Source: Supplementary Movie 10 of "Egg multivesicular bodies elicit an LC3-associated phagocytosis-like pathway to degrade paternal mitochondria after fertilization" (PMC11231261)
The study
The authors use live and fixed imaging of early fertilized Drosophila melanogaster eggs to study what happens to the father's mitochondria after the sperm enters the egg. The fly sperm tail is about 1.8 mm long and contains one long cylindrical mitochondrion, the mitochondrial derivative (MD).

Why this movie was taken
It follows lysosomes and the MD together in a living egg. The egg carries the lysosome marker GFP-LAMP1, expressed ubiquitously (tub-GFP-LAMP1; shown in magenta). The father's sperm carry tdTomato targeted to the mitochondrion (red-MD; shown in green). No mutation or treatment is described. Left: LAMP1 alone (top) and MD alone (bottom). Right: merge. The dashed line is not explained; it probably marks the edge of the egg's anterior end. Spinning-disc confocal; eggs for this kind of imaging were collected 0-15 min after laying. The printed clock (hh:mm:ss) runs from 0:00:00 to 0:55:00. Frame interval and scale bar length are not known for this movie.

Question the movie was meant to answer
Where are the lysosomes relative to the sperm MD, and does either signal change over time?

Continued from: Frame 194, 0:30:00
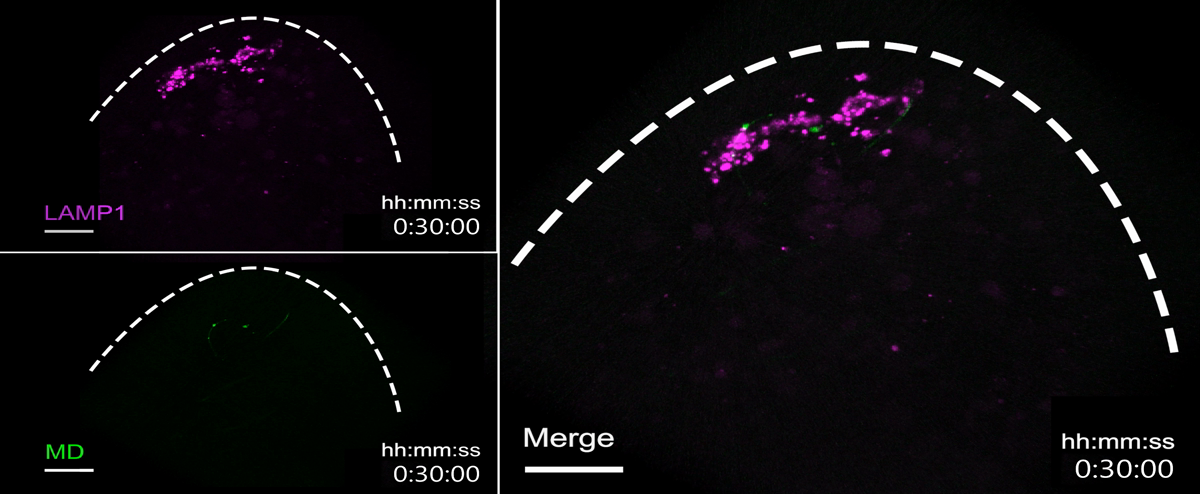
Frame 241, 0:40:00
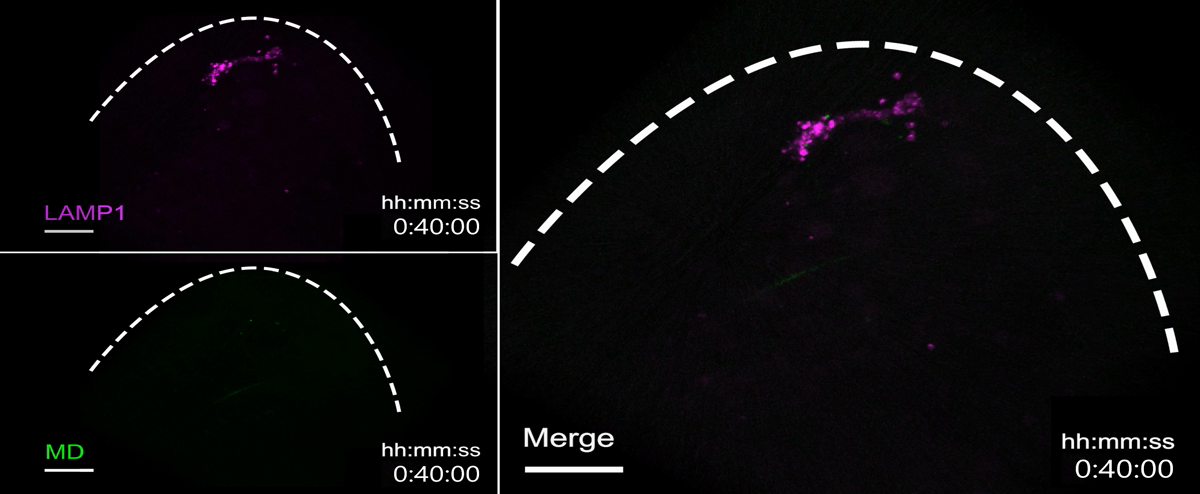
The egg is losing tdTomato from the anterior MD remnants while the lysosome signal around them falls too. The LAMP1 signal halved by 0:35:00 and is about 30% of its 0:30:00 level by 0:40:00. The crest bead by the swelling-side cluster has fallen by a similar amount, and the large bead beneath the band even further. Both keep their places relative to the LAMP1 clusters, so fragments and lysosomes are either physically held together or carried by the same cytoplasm. The beads' decline fits slow digestion, but because lysosomes and yolk-like bodies dim alongside them, a depth change or bleaching probably contributes much of it.

The stretch beside the other LAMP1 cluster faded without beading by 0:35:00 and is now gone, so its earlier graininess is not supported as the start of fragmentation.

Deeper in, the middle stretch, reduced to a trace at 0:30:00, has brightened along its old curve at 0:35:00 and further since, though less of it is now visible. That recovery supports its earlier loss being partly movement out of depth. No dense lysosomes surround it, so MD still lies outside the lysosome patch.

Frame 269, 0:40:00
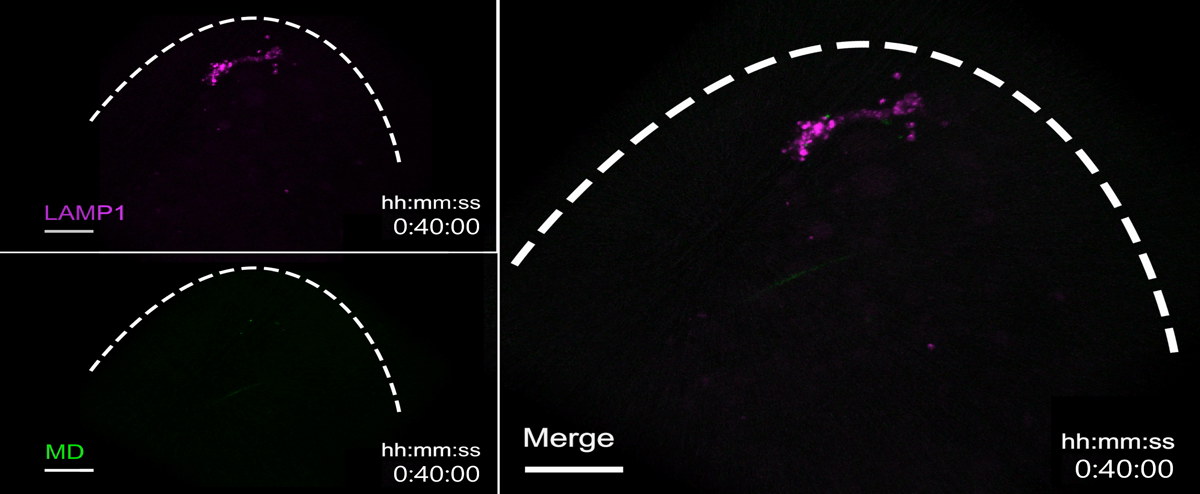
The egg shows no change, because the clock still reads 0:40:00, so this hold cannot tell us whether the fading of the remnants is slow digestion or a depth change.

The shape of the lysosome patch does bear on how remnants and lysosomes are held together. The patch is two LAMP1 clusters joined by a narrow, dimmer bridge, and the few remaining tdTomato specks lie beside the denser cluster and near the other end of the bridge. Lysosomes lined up along leftover tail structure could produce this, perhaps along an axoneme that is unlabelled here, but vesicles gathered by cytoplasmic flow or microtubules could look similar. Most of the LAMP1 signal has no visible tdTomato within it, so these lysosomes may already have digested their MD cargo, or may never have held any.

The deeper MD stretch fades gradually at its ends without separate beads, which again fits a tube leaving the imaged depth.

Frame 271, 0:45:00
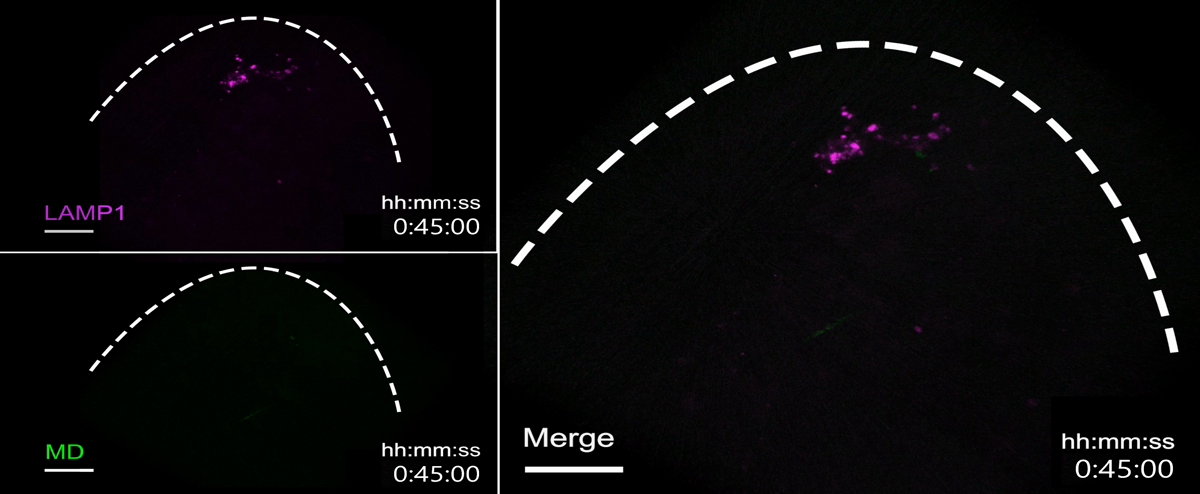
The lysosome patch is loosening, and the remnant bordering its densest part has disappeared. The tdTomato bead at the edge of the denser LAMP1 cluster, and a faint speck within that cluster, are no longer visible, while two dim remnants near the other end of the bridge persist with similar spacing. Selective loss beside dense lysosomes fits local digestion, but with so few remnants, movement out of the imaged depth could explain it too.

The bridge has broken into scattered LAMP1 vesicles, the far cluster is sparser, and several vesicles now sit separately nearer the anterior edge. This weakens my idea of lysosomes held along one continuous tail scaffold, though a few still follow the old line. Lysosomes may be dispersing as their cargo runs out, or flow may be pulling the patch apart.

The deeper MD stretch is shorter, fainter and farther from the tip, with no lysosomes gathered on it and no separate beads. Continued movement out of depth remains more likely than digestion.

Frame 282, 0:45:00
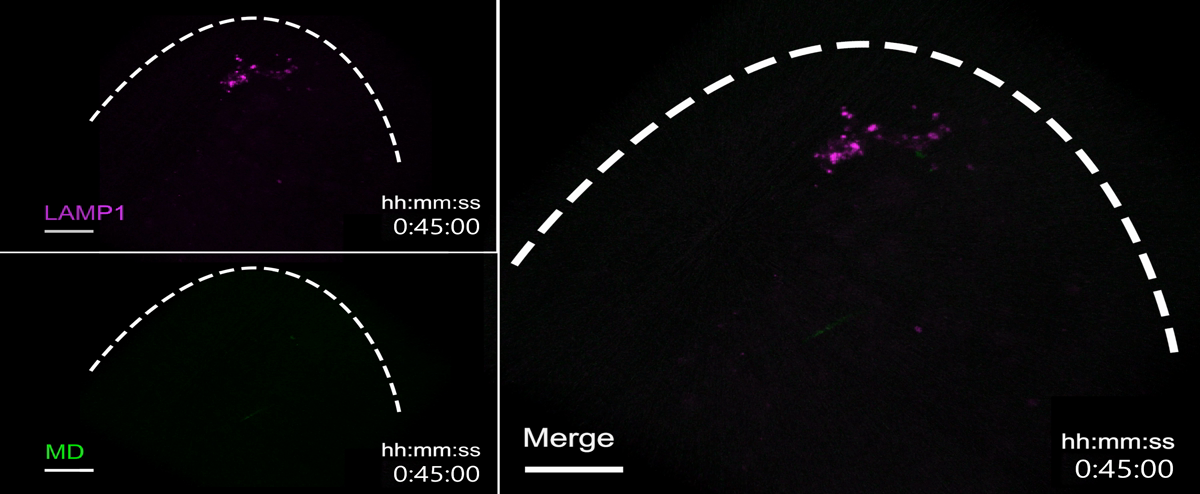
The egg shows no change, because the clock still reads 0:45:00, so this hold cannot show whether the lysosome patch is still loosening or the last remnants are fading.

The contrast between the two markers within the patch is informative but limited. Compact LAMP1 vesicles remain while only two dim tdTomato remnants persist, beside the sparser cluster. Yet the patch's LAMP1 signal is itself only about one sixth of what it was at 0:30:00, so depth or bleaching has probably lowered both markers. The stronger clue is that one remnant vanished within five minutes beside the denser cluster while its neighbour farther along kept its brightness. General bleaching cannot explain that difference, so local MD degradation is plausible, although one small fragment slipping out of the imaged depth could also explain it.

LAMP1 brightness should not be read as digestive activity. In some fly GFP-LAMP1 reporters the GFP faces the lysosome interior, where acid and proteases dim it, so highly degradative lysosomes could be under-represented; the tag's orientation is not given here.

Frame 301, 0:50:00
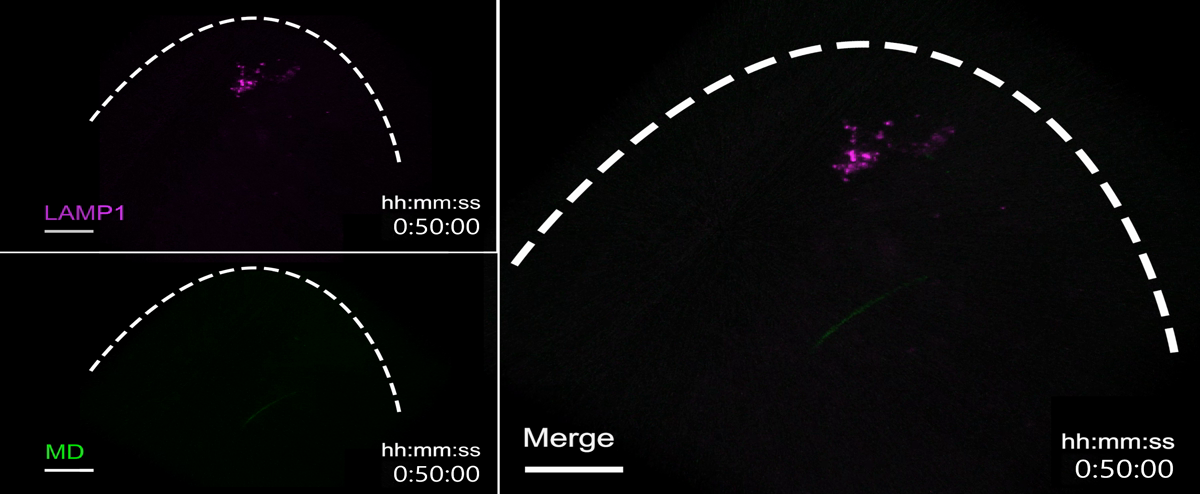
The egg has brought more of the deeper MD back into the imaged depth: a stretch that had shrunk to a short streak is now a long, smooth, gently curved tube, probably the same one. A digested mitochondrion could not regrow in five minutes, so its earlier shortening was mostly movement or a focus shift. It remains unbeaded with no lysosomes gathered along it, while the anterior segment is nearly gone, so MD loss is still local rather than spread evenly along the tail.

Near the tip, the denser LAMP1 cluster has drawn together again, which weakens my suggestion that lysosomes disperse as cargo runs out; flow rearranging the patch now seems likelier. The sparser cluster has become dim and blurred, and the tdTomato remnant beside it has faded too. Their joint dimming suggests that this side is leaving the imaged depth, so the remnant's fading is weak evidence for digestion. No MD signal is visible within the sharp, dense cluster, which still fits earlier degradation there.

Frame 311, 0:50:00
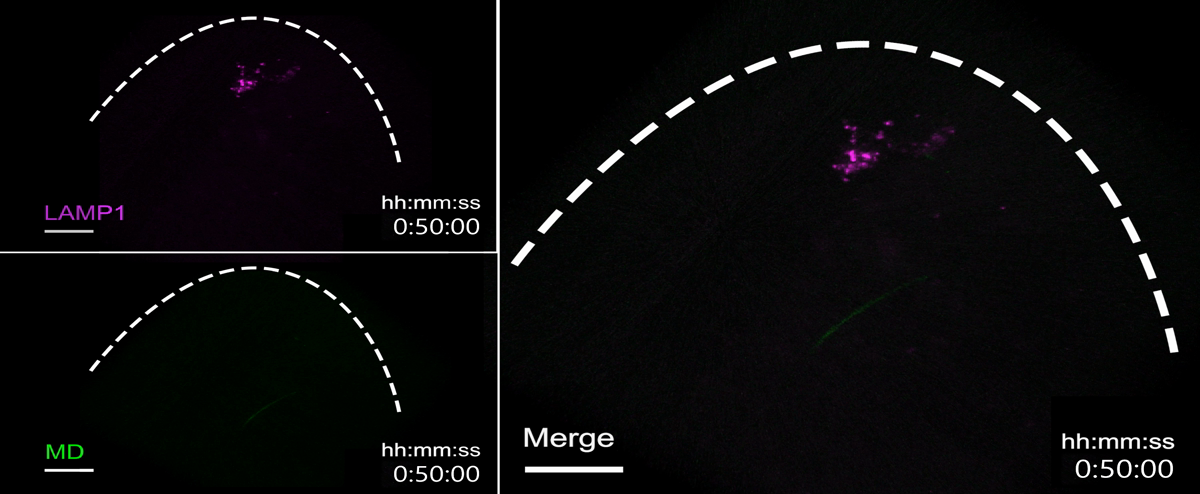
The egg shows no change, because the clock still reads 0:50:00, so this hold cannot show whether the deeper MD is stable or whether the dense lysosome cluster stays together.

The deeper MD stretch is brighter at the end farther from the lysosomes and fades gradually toward its other end, without beads. That gradient fits a smooth tube tilted through the imaged depth. It would also fit tdTomato being lost first from the end nearer the lysosome patch, but a wide gap almost free of LAMP1 vesicles separates the two, so local lysosomal digestion is the weaker explanation.

The stretch is also much dimmer than the deeper MD was at the start. Bleaching, depth or slow loss of tdTomato from an outwardly intact tube could each contribute, so its smooth shape shows that it has not visibly fragmented, not that its contents are untouched.

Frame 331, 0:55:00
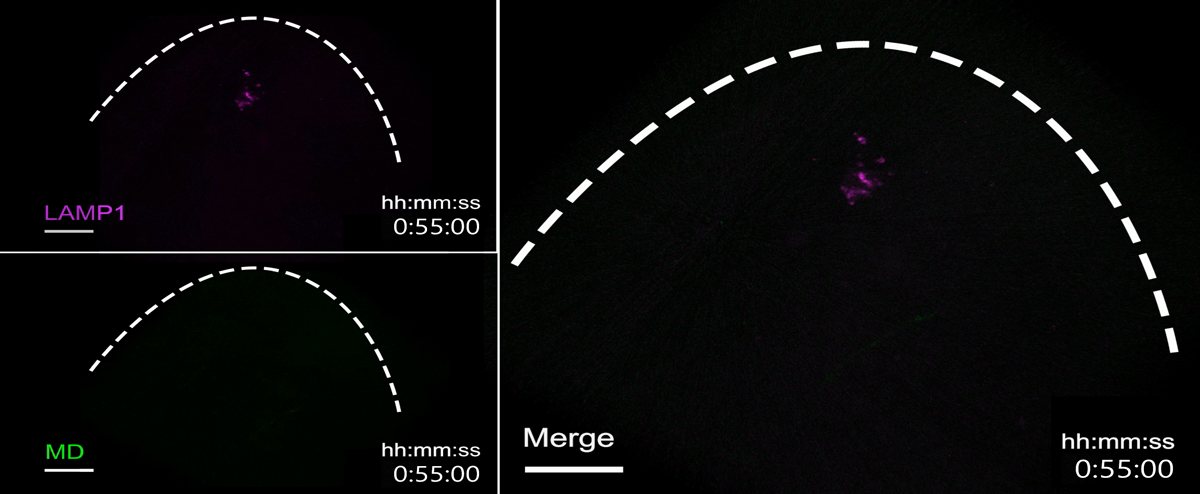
The egg's anterior lysosome patch now contains no visible MD: the last tdTomato remnant has vanished along with the sparser LAMP1 cluster beside it. Because they disappeared together, and the surviving cluster also dimmed, this last step is probably mostly movement out of depth rather than a final burst of digestion. That cluster keeps its rough arrangement but sits farther from the tip.

The deeper MD has moved the same way and is much dimmer. Only a short streak stands out, but a very faint trace continues from it along the same curve, nearly as long as the tube seen five minutes ago, so the stretch has not been cut down. The streak lies at the end that was dimmer then. This reversed brightness favours changing tilt or depth over loss starting near the lysosomes. No lysosomes surround it.

Over 55 minutes, the anterior MD beaded and was lost among persistent LAMP1 vesicles, consistent with lysosomal degradation. The movie does not show that lysosomes caused the beading, or that the deeper MD was destroyed.

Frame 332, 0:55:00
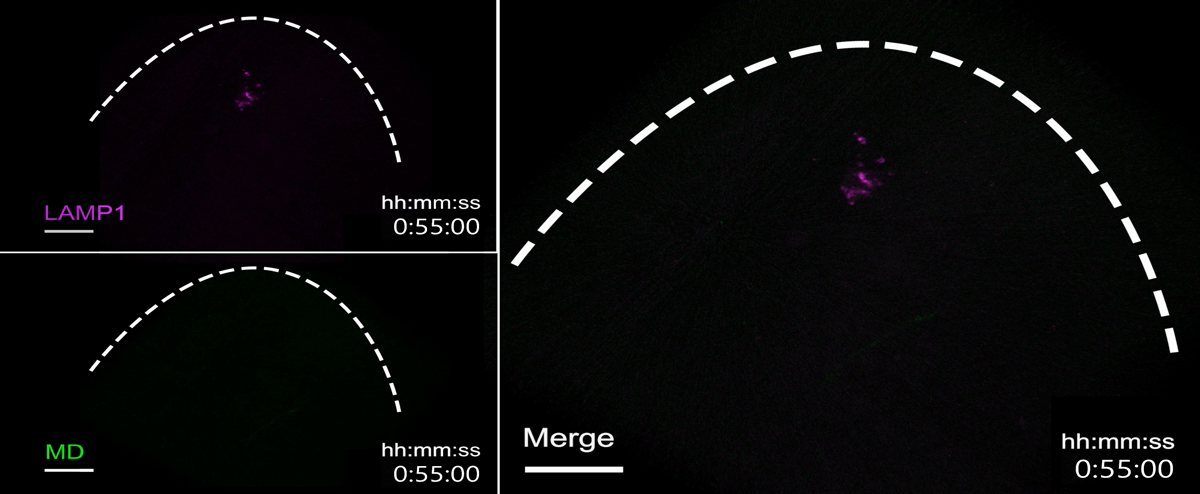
The egg shows no change, because the clock still reads 0:55:00. The slight flicker in the background is not an event, and this hold cannot show whether the last deep MD streak or the lysosome cluster is stable.

The egg's end state does limit how the overall loss can be read. LAMP1 has also declined, from a broad anterior band to one compact cluster, and the dim, yolk-like bodies of the deeper cytoplasm are now barely visible. Digestion of the MD would not remove yolk, so bleaching or a depth change has probably lowered both signals, and the near-absence of tdTomato overstates how much MD was destroyed. The strongest evidence for degradation remains the earlier, local beading and loss at the anterior tip, when nearby lysosomes were still well imaged. Imaging the full depth, or blocking lysosomal acidification, would test whether lysosomes are needed.

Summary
The fertilized egg takes in the sperm tail with its giant mitochondrion, and in other work egg-derived endocytic and autophagy-related vesicles break the MD up. Here LAMP1 vesicles were concentrated beneath the anterior tip from the start, and the MD segment among them was already thin and ended in tdTomato dots (0:00:00). By 0:05:00–0:10:00 that segment had become beads on a thinning thread, which stayed traceable along part of the arc to 0:30:00 and probably kept the beads in order. From 0:05:00 to 0:20:00 the anterior tdTomato fell by more than half while LAMP1 stayed nearly steady. Few remnants were left by 0:45:00, and none was visible at 0:55:00.

Deeper MD stretches stayed smooth and unbeaded. They dimmed together at 0:20:00, faded to traces by 0:30:00 and partly recovered at 0:35:00–0:40:00 and 0:50:00, so movement through the imaged depth explains much of their apparent loss. They never regained their early brightness, so bleaching or slow loss from an intact tube may add to it. After 0:30:00 the LAMP1 signal also fell steeply, to one dim cluster. Lysosomal digestion could explain the early anterior loss, but the late decline of both signals is probably partly bleaching or depth.

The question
The movie answers the question partly. Location is clear within the imaged depth: lysosomes crowd around the anterior, beading MD, while the deeper stretches have few neighbours (0:00:00, 0:10:00). About half of the anterior MD signal overlapped LAMP1 at 0:00:00 and only a minority from 0:05:00, little different from chance for MD lying in the same band; overlap does not prove that MD is inside lysosomes.

Both signals change, at different times. The anterior MD beads and declines from 0:00:00, whereas LAMP1, after an early drop by 0:05:00, changes little until 0:30:00 and then shrinks to one cluster (0:55:00). How much MD the egg destroyed remains unclear because of depth changes and possible bleaching, and the movie cannot show whether lysosomes cause the breakdown.

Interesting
1. The anterior MD beads at fairly even intervals, and the beads keep their order on a thin thread (0:05:00–0:25:00). A loop in another wild-type egg of this study also beaded along its own line before fading. The membrane may pearl as internal support fails, with the axoneme or thin links holding the pieces. Beading is clear; the mechanism is a guess. Electron microscopy, or co-imaging tubulin and MD membrane, would test it.

2. Smooth MD lies against dense lysosomes at 0:25:00 without visible beading before it fades and leaves view. Proximity may not be enough, and an earlier vesicle coat may have to prepare the MD. Confidence is low to moderate, since contact was brief and depth uncertain. A smooth outline does not prove intact contents: in another egg of this study, smooth stretches faded in place without beading. Full-depth imaging of Rab7, Atg8 and LAMP1 together, with and without blocked lysosomal acidification, would test the order.

3. The lysosomes are polarized beneath the anterior tip from the first frame. They may be recruited by sperm entry or already placed there by the egg; mouse oocytes gather endolysosomes into large assemblies before fertilization (PMC11913445). The enrichment is clear within this depth; its origin is unknown. Comparing unfertilized eggs and disrupting microtubules would help separate these.

